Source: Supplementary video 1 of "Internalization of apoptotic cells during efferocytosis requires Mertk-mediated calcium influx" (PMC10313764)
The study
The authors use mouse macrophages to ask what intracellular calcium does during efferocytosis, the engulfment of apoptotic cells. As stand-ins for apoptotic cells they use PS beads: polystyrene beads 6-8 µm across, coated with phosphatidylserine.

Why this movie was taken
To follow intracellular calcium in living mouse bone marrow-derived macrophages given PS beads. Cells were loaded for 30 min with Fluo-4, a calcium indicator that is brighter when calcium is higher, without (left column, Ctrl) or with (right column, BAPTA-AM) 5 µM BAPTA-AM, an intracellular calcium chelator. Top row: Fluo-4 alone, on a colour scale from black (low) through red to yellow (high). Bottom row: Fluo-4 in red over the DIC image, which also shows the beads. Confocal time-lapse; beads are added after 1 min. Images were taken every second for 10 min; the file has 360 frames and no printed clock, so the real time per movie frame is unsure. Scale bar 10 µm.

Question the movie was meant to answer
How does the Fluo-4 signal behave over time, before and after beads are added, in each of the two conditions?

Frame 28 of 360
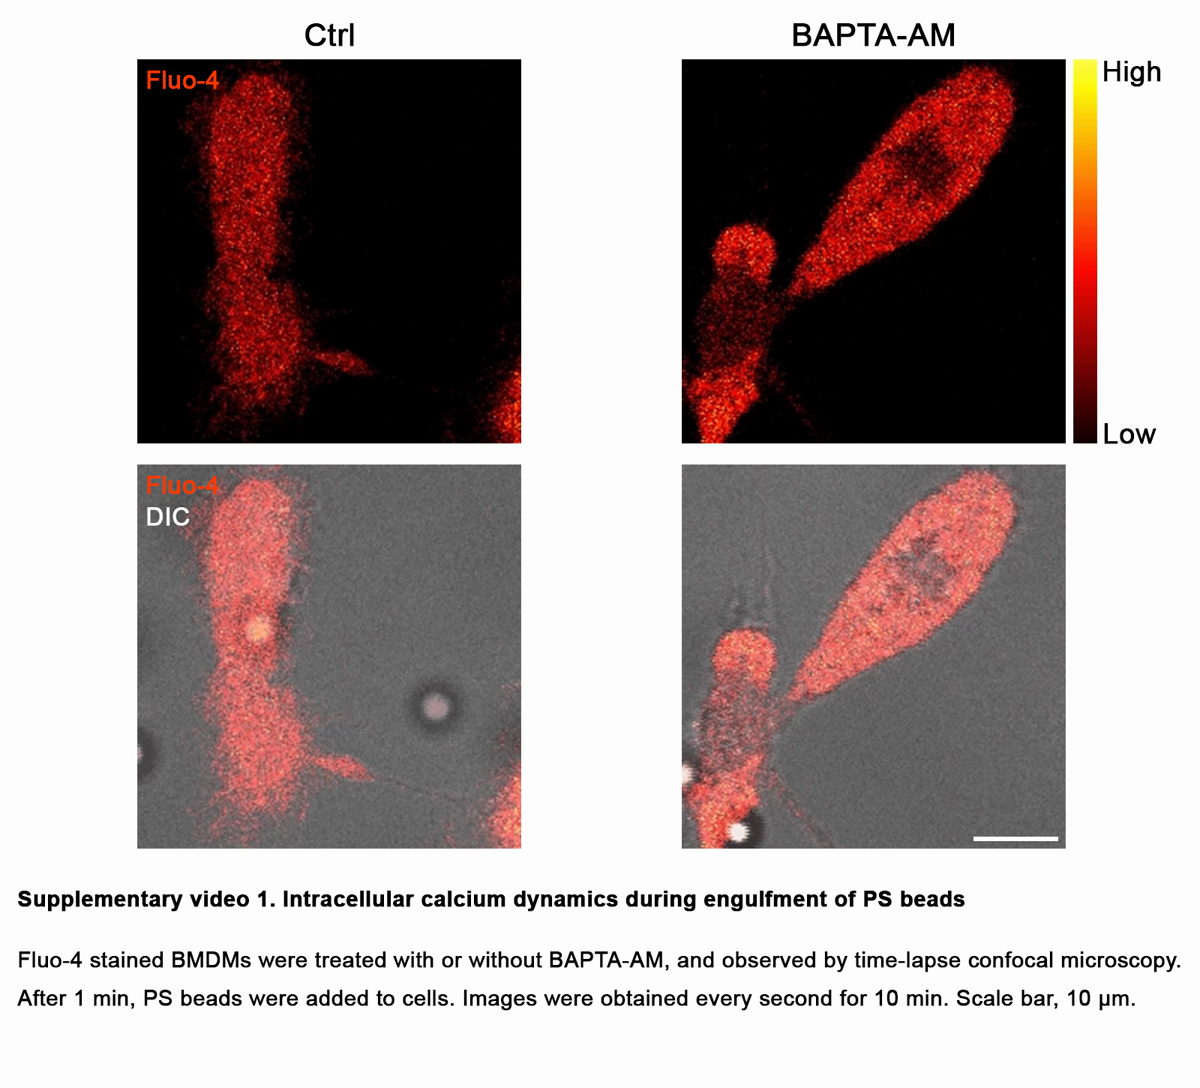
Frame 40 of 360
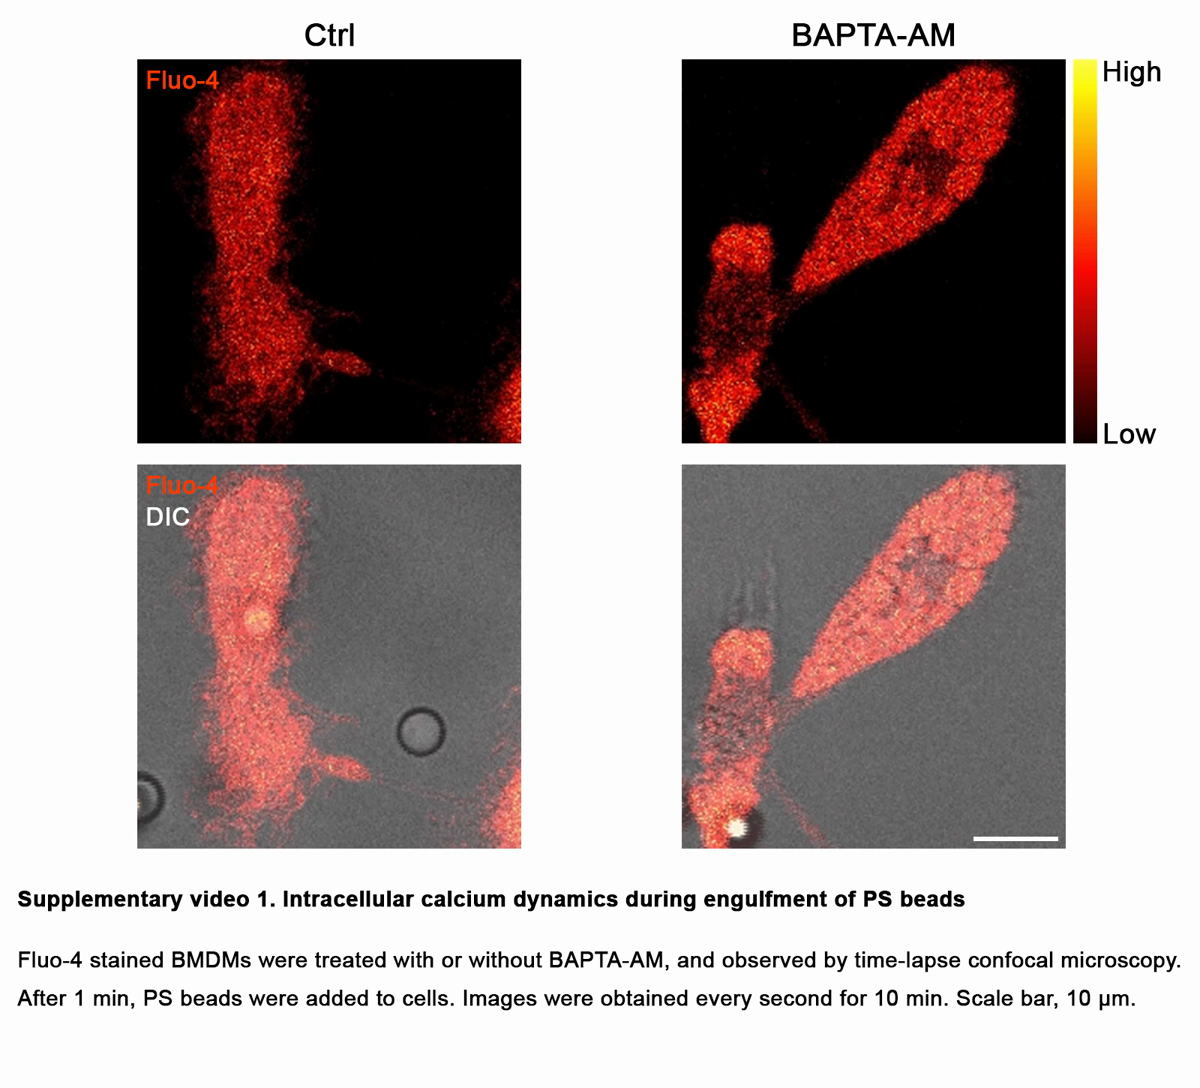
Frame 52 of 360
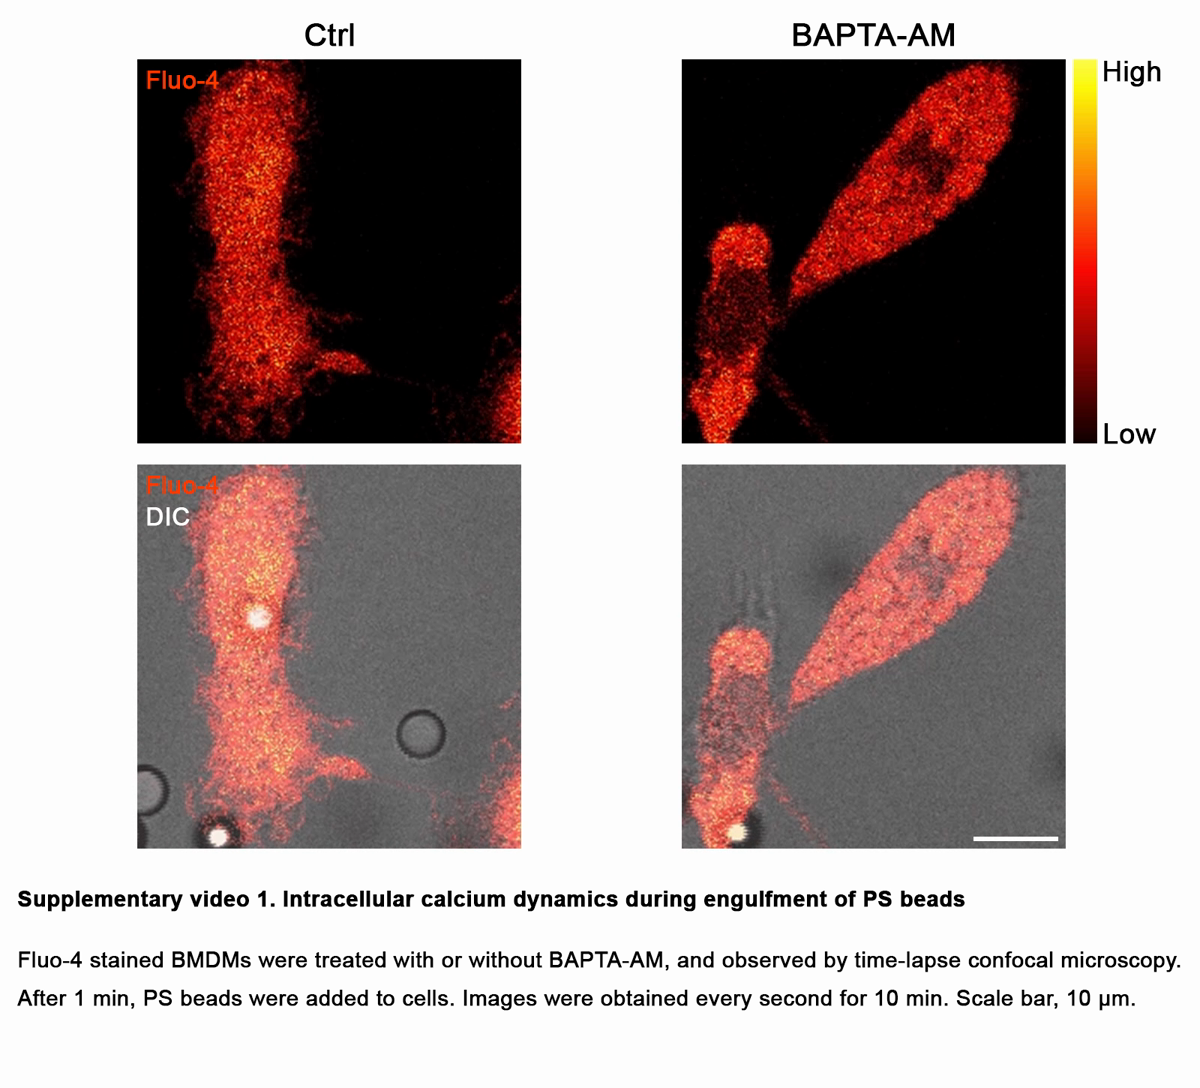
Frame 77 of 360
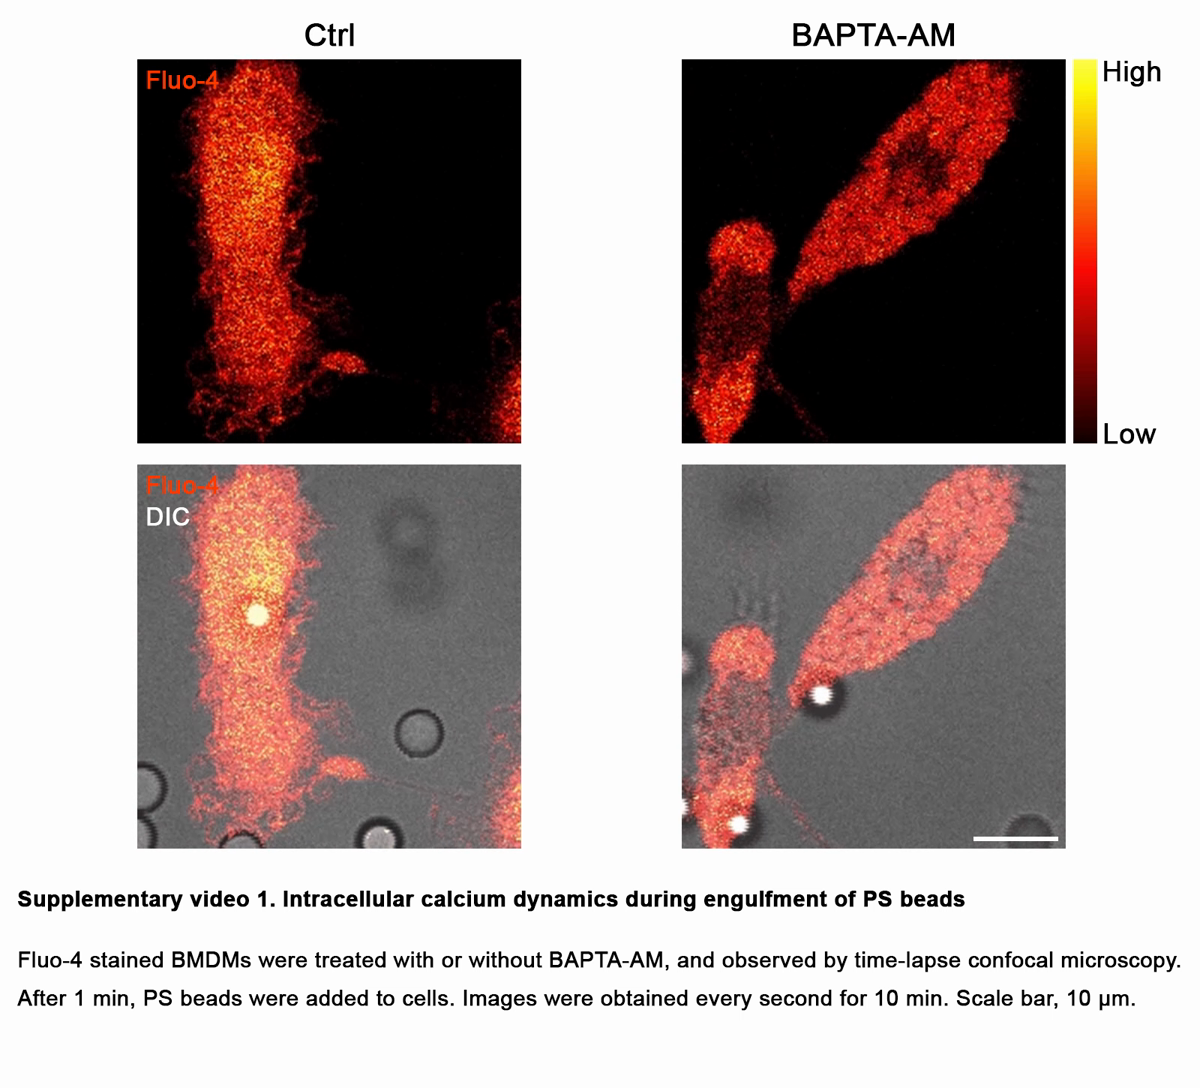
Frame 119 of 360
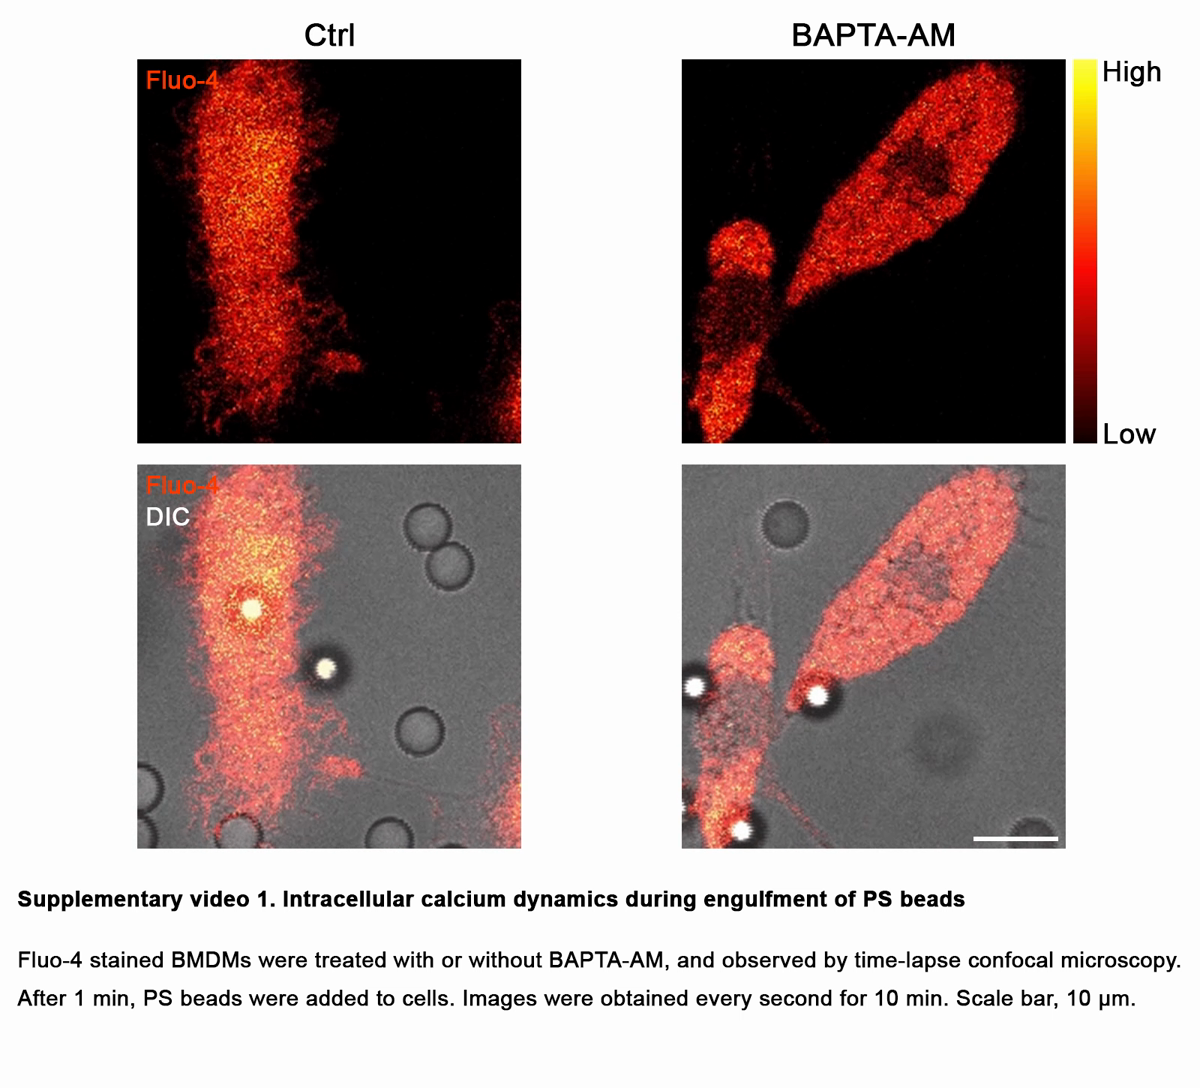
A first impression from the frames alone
One early cell-wide calcium rise, then several cups form while calcium falls, with no second rise. In the frames, Fluo-4 rises through the whole cell after the first bead arrives and peaks around frames 84-93. It then declines while cups appear in turn at the frayed end (by 119), waist (by 233) and broad end (by 278). Later bead contacts cause no visible second rise. If each wrapped bead needed its own cell-wide calcium signal, there should be several rises. Inference: the first contact may switch the cell into an engulfing state that lasts minutes and is refractory to new triggers, through receptor desensitisation, partly empty stores or raised clearance. Small calcium signals near each cup are not excluded. One cell only.

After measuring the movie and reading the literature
One early calcium hump, then several bead cups
In one macrophage given lipid-coated beads, calcium rose once through the cell and then fell slowly while cups formed at three sites, but calcium stayed above its starting level, the only other control cell in view seemed to pulse repeatedly, and the cells had been prepared without calcium, so the movie does not show that a first contact switches the cell into an engulfing, unresponsive state.

The tests that the switch idea needs (bead-free medium addition, two bead waves, chelation after the peak, more cells) are missing and cannot be run on this movie. What follows is one cell.

That control macrophage shows one large calcium hump, then cups at three sites. Core Fluo-4 reaches about 3.1-fold near frame 88 and declines to 1.6-fold. Cups appear, by eye, at the frayed end, the waist and the broad end. Of four later bead contacts scored, none gave a core step outside the null, though the waist contact came close; at least two other landings were not scored. Brief injected transients of 15% were always recovered, 10% mostly (34 of 43), 5% rarely; slow rises are not bounded. Small bumps of 1-6% exist, some near bead events.

Three details undo the proposed switch. The rise is under way at frame 1, whereas the first bead reaches the cell at about frame 24. Calcium never returned to its starting level, so late cups formed at 1.6-2-fold and need no memory. And in the only other control cell, partly in view, signal pulses near frames 46, 188 and 276; its edge moves, so these may partly be shape.

Other measurements limit any calcium story. BAPTA-treated cells also brighten, doubling in total over frames 1-36, before levelling, and the authors' plot jumps at addition in opposite directions. Focus or medium change therefore contributes early. The control's fastest rise, near frame 54, comes after BAPTA levels off and after a bead lands at 46, which favours a true bead-linked component.

Cells were loaded and washed in calcium-free buffer. If beads came in calcium-containing medium, store-operated entry could give an overshoot and plateau. I could not read that detail, and the neighbour's lack of a slow hump counts against it as sole cause.

Supplementary Fig. 1 plots this trace and pictures the cups, but the text read does not discuss serial cups without new rises. My fit suggests the movie starts near bead addition at 32-36 frames per minute. Mouse macrophages are known to oscillate and then sustain calcium on apoptotic cells (PMC9184625); fly macrophages flash once per corpse (PMC4912690); Fc-receptor uptake continues without the global signal (PMC7360967). Uncoupling is known in kind.

I conclude that the observation is partly right and the refractory-state interpretation unsupported. What is left is one cell, with an ordinary explanation likelier than a switch.

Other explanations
Refractory engulfing state (the reader's reading). For: 0 of 4 scored later contacts gave a clear core step. Against: one cell; raised baseline; some landings unscored; the waist contact near the null limit; the neighbour appears to pulse at 188 and 276. No test of refractoriness exists here. About 0.1.
Focus, thickness or medium artefact as main cause. For: the paper's plot jumps at addition in opposite directions (Ctrl up to about 1.35, BAPTA down to about 0.67); BAPTA total doubles over frames 1-36 (517 to about 1050) and mean rises 0.218 to 0.284; a fixed BAPTA region, not checked against the cell outline, rose about threefold (0.037 to 0.122), another 1.8-fold. Against: BAPTA stops rising at about 36, while the control climbs fastest near 54. Probably contributes to frames 1-36; about 0.15 as main cause.
Small or local signal at each contact. For: late bumps of 1-6%, limit about 10-15%; local signals drive Fc-receptor phagocytosis (PMC7360967). Against: no resolved local rise. Compatible with the best explanation, about 0.4.
Bleaching or dye loss as cause of the fall. BAPTA mean drops only about 4% after frame 110, total about 12%, against roughly a halving in control. Assumes equal settings; dye export in control not excluded.
Calcium and cups unrelated in this cell. Not excluded, about 0.1.

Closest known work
Nearest: PMC9184625 (Schappe 2022, opened): mouse BMDMs oscillate about every 49 s on sensing apoptotic cargo, then show a sustained rise tied to acidification. Same cell type, calcium during engulfment; differs in target and indicator. What would be left as new is only one cell in which scored later bead contacts lacked a large new global rise.
PMC4912690 (Weavers 2016, opened): fly macrophages give one flash per corpse, including a second in the same cell 3 min later; 68 events in 45 cells; fluorescent beads gave none. Differs in species and target; argues against a general refractory state.
PMC7360967 (opened): FcgammaR beads evoke oscillations in BMDMs, and uptake persists when global calcium is suppressed. Same uncoupling in kind; different receptor.
PMC8534458 (opened in passages): apoptotic cells trigger Mertk-dependent store-operated entry; plate-reader averages after calcium re-addition.
PMC10313764 (source, opened): plots the trace.
PMC3994969 (abstract only): need for calcium in phagocytosis is disputed.

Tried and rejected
Saturation hiding a second rise: rejected (6 frames). Repeated frames: none. General bleaching: BAPTA mean nearly stable. Contact-triggered steps: 0 of 4 scored outside the null. Local rim rise at the waist cup: rejected because rim pixel count rises with it. Shared focus jump behind neighbour's pulses: late core and neighbour high-pass traces correlate at r = -0.14, though the pulse at 276 falls with a small core bump near 278. The classic frustrated-phagocytosis oscillation paper was found only as a citation. Not done: scoring every bead landing; an objective cup measure; tracking shape change in the neighbour.

